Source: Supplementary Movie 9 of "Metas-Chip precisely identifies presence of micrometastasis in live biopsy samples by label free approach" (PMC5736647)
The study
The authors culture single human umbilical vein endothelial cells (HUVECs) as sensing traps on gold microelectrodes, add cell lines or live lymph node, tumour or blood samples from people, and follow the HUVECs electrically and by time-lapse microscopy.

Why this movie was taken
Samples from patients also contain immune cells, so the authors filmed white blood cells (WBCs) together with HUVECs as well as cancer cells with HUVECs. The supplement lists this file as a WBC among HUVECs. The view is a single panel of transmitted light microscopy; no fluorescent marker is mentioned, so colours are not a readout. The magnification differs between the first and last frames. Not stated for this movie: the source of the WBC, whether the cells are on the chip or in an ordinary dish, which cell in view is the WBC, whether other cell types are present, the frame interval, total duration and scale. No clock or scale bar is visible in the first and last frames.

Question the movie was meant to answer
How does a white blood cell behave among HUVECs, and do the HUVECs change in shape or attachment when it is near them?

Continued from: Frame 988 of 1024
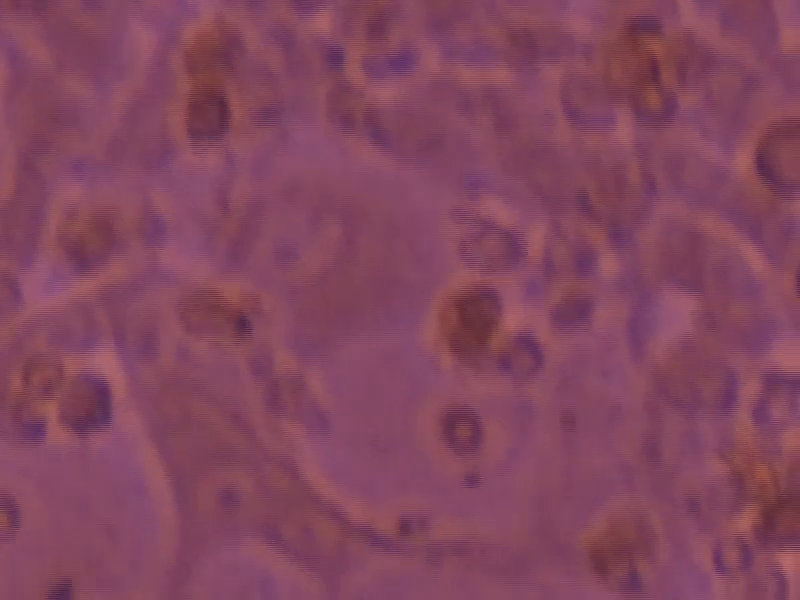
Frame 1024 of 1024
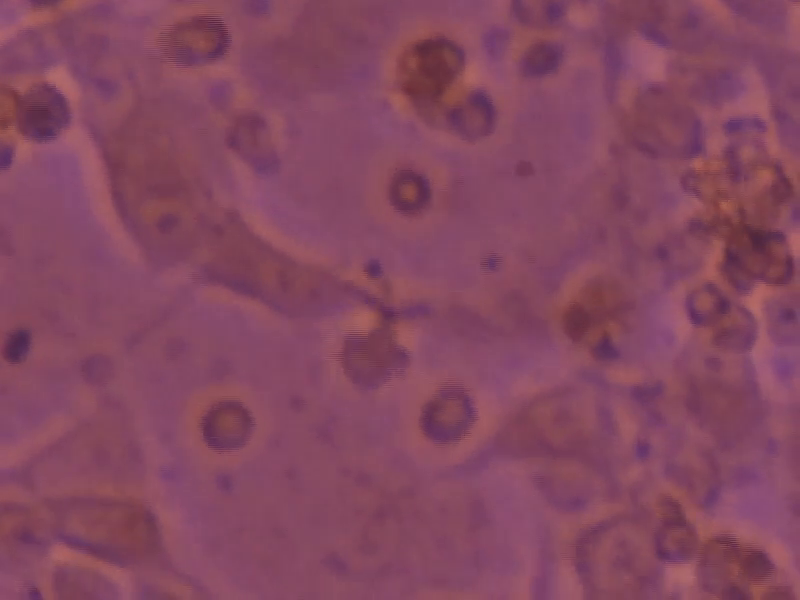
The best WBC candidate crosses the thin process of the slender endothelial cell and probably tugs on it. It rounds the dark compact body, passes the ring-shaped cell, bends into a kidney shape, then appears beyond the process. There it slows and rounds up, joined to the process by a short dark stalk. The process was a smooth curve before the crossing and is kinked afterwards, making this the clearest local deformation linked to a WBC so far. A uropod still gripping the endothelial surface, probably through integrins, while myosin II pulls the rear in would explain it, though small dark bodies already at that spot may add to the stalk.

The endothelial body also narrows as a broad margin draws in, perhaps independently, but the cell stays attached. Passage over or under is unresolved.

The second probable leukocyte rounds, turns angular and becomes oval beside the strip, travelling little. The movie therefore ends with active WBC patrol and minor endothelial deformation, without visible WBC-caused detachment.

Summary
HUVECs hold the substrate through stable integrin adhesions, while leukocytes crawl over or under such cells by extending actin-rich fronts and releasing short-lived adhesions. No clock is visible, so times are frame numbers. At frame 1, spread HUVECs, bare gaps and many rounded cells of uncertain identity are mixed. By frame 130, a labelled WBC has briefly touched a spread HUVEC and left. A motile small cell, probably the same one, then loops among the cells to 388; meanwhile one rounded cell divides (201–207), and a spread HUVEC rounds up with the small cell nearby and collapses (287–307). From 430 to 586, at least two small motile cells repeatedly touch a large round cell. The labelled WBC flattens out of sight at a HUVEC edge (589), is hardly visible until it re-emerges at about 663, then patrols in full view. It can be followed past the loss of its label (about 815) as a teardrop with a trailing tail, probably a myosin-squeezed uropod. It reverses repeatedly and ends apparently joined to a kinked endothelial process (1024).

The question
The movie answers partly. The WBC crawls actively: it changes shape, reverses and makes brief contacts while nearby round cells stay put. Most HUVECs it meets remain spread and attached, including one it crosses directly (781–785). Small shape changes do occur: an edge blunts as the WBC disappears there (587–591), and a thin process kinks after a crossing (1007–1024). One spread HUVEC rounds up and collapses after a motile cell comes within about a cell diameter (283–307), so WBC-linked loss cannot be excluded, but contact at onset is not resolved. No WBC-free control is shown here; in the study's companion movie with healthy-donor WBCs, sampled views show sparse HUVECs mostly still spread. The label is intermittent, and attachment is judged only by outline, so weaker adhesion could go unseen.

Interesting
First, the WBC's near-invisibility from 589 to 661 suggests crawling beneath the HUVECs, as described for T cells under endothelium (PMC5810271). Confidence is moderate, because the position then rests on the authors' label. Confocal sections with separate membrane dyes would test it.

Second, four cells round up or swell and then abruptly shrink to granular remnants (303–307, 607–611, 849–857, 919–927). I am fairly confident of the shrinkage, less so of death. A small cell is close by in three cases, but no visible WBC touches the cell that collapses at 607–611, so stress unrelated to leukocytes may suffice. Either could mimic invasion in sensor data. A death dye, lineage markers, WBC-free controls and simultaneous impedance recording would separate them.

Third, tails linger at the last contact (785–791, 843–847), and the final one coincides with a kinked process. A gripping uropod may pull on endothelium, a small force an electrode might detect. Confidence is low to moderate, since small dark bodies lie at the kink too. Traction force microscopy, with and without integrin or myosin II blockade, would test it.

